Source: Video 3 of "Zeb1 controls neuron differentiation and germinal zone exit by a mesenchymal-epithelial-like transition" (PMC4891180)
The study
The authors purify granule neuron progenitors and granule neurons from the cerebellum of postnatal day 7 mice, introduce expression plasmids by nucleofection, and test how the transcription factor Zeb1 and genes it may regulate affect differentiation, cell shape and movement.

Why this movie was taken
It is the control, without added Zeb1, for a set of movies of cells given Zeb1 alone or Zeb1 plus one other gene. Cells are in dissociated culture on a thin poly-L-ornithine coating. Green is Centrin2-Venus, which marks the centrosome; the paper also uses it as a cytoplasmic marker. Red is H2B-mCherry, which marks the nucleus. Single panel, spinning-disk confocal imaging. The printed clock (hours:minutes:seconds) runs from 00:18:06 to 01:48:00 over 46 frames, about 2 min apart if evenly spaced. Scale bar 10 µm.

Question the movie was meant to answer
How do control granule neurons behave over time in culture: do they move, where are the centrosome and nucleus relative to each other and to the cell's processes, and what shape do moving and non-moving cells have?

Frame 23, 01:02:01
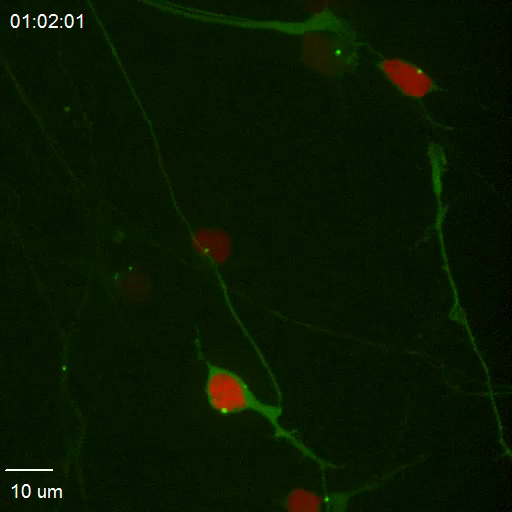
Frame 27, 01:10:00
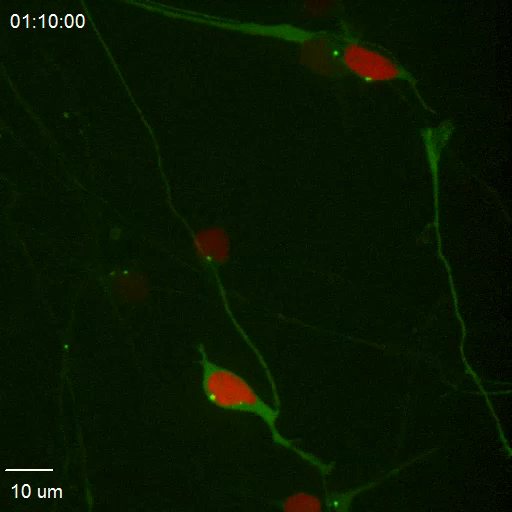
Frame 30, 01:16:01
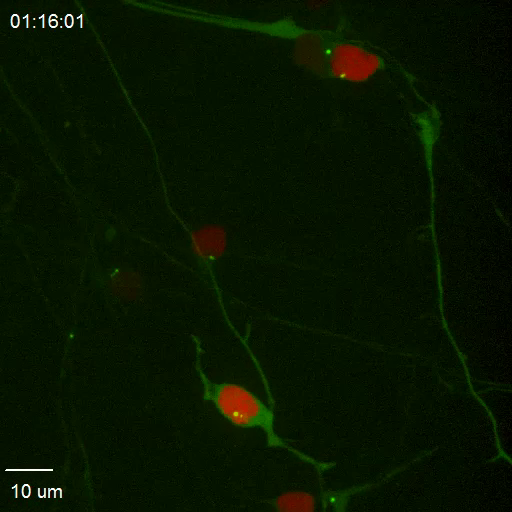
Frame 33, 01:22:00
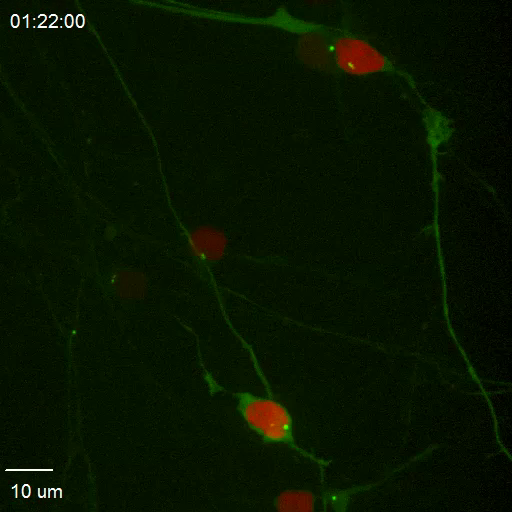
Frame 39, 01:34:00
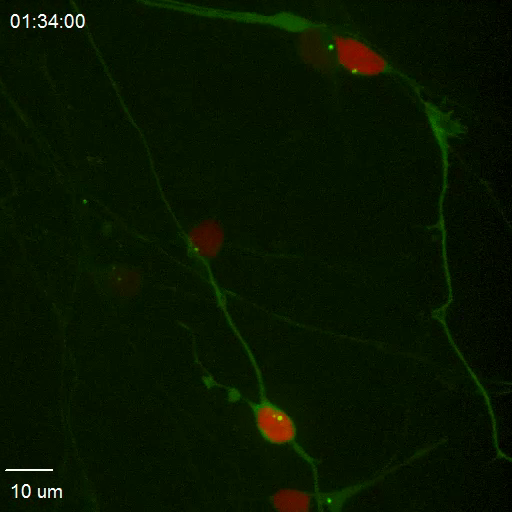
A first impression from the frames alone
The trailing process regrows rearward while the soma migrates the other way. Seen: the thread is a short stub at 01:12. By 01:26 its visible tip lies roughly 10 µm further rearward, near where the process had reached around 00:48, while nearby nuclei hardly shift. The notes ascribed the early lengthening mainly to a fixed tip, but after 01:16 the tip itself seems to extend. Inference: either active regrowth against the direction of travel, or cytoplasm refilling a thin retraction fibre left on the old path.

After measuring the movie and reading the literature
Neuron's tail re-lengthens backward as cell advances
In one cultured cerebellar neuron (one event), the visible tip of the thin tail moved about 12 µm backward in 14 minutes while the cell body moved about 12 µm forward; whether the tail grew anew or refilled a remnant of its old path is not settled.

Two things come first. The deciding test, a membrane marker for an empty tube, cannot be run here. And the available substitute went against a persisting fibre: in frames 27-29 nothing is found along the later route (11 of 15 control paths score higher), although an added line of 4 grey levels is detected there; one of 2 levels is not.

What is seen is one event in one cell. A bipolar granule neuron moves toward lower right with a tail that has shrunk to a stub by 01:12. Between frames 28 and 35 the visible tip shifts about 12 µm rearward (9.8 µm by frame 33 on the automatic trace; frame 35 was read by eye), while the nucleus moves 12 µm the other way and two neighbouring nuclei move about 1 µm. About 9 µm of the gain persists to the end. Drift and stretching from a fixed tip cannot produce this. A crossing axon beside the tail keeps its width and brightness, which speaks against a whole-field focus change, though not against a local tilt of the thread.

The stub is also the low point of an oscillation: the tail had shortened by frame 22, lengthened at frame 24, and shortened again. In frames 24-26 a dim fibre lies along the later route (z about 5). It could be a remnant of the old path, or a filopodium withdrawing.

The mechanism is open. Refilling or regrowth along a remnant (0.4) fits the retraced route, the early signal gain and later thinning, and a Video 5 tail with a fibre running beyond its knob. Active growth without a remnant (0.35) fits the empty frames 27-29, the spiky tip, and branches put out by trailing processes in Videos 1 and 7. Local tilt gets 0.18.

The same sequence recurs in 0 of 5 other movies opened; related behaviour behind a moving soma appears in 3 of 5, judged by eye.

The source paper does not report it in the text passages searched or in Figs 2, 5, 7, 7 supplement 1 and 9. Regrowth along retraction fibres is already named as a fate of retracted neurites (PMC3705140), and granule neuron somas pass adhesions that end up in the trailing process (PMC4289176). What remains new is small: a single instance in the tail of an advancing granule neuron, with cause and any link to the nuclear step untested.

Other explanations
Active regrowth with no remnant (0.35). For: no fibre detectable in f27-29; cone-like tip with side spikes in f29-30; about 0.9 µm/min; the tail had already extended once at f22-24; branches grow from trailing processes in Videos 1 and 7. Against: it retraces the old route, which may however be a substrate cue.
The thread swings or tilts out of plane locally (0.18). For: z-handling of the dissociated-culture movies is not stated in the Methods read; nuclear green rises at f34; in Video 5 f5 a thread fades and returns. Against: the neighbouring axon and nuclear edge keep their sharpness; stub ends are crisp. This excludes a whole-field focus shift better than a local tilt.
Passive stretch from a fixed tip (under 0.05): the tip itself moves 12 µm.
Stage drift (under 0.02): neighbours move about 1 µm.
Neighbouring neurite mistaken for the thread (under 0.03): the thread is continuous with the soma in f30-33.

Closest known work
Nearest: PMC3705140 (opened at keyword passages), growth cone collapse in NG108-15 cells: it lists re-growth along neurite remnants (retraction fibers) among fates after collapse and retraction. Same: retraction, fibre, regrowth on the old line. Left as new: only that the process is the tail of a granule neuron whose soma is advancing, in one event, and the fibre was not detected just before regrowth.
PMC4289176 (opened at passages): granule neurons; the soma slides past adhesions that end in the trailing process. Same cell type; no tail regrowth in those passages.
PMC7490296 (opened at passages): review; short trailing process; no regrowth in those passages.
PMC9950420 and PMC7617726 (not opened, openings only): swellings on retraction fibres, perhaps relevant to the late beads.

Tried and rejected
Far-left and far-right registration lost lock on moving neurites and was dropped. Tip traces at +7 and +10 break at dim gaps, including in f18, f25 and after f33; the +5 trace also breaks at f35-36, so f35 was read by eye. The row-maximum kymograph was dominated by the soma. Fixed-row measurement in Video 5 was spoiled by the tail leaving the window; pictures only are used. My first weighting of 0.55 for a persisting remnant was lowered after the added-line test. Drift and fixed-tip stretching rejected as sole causes.

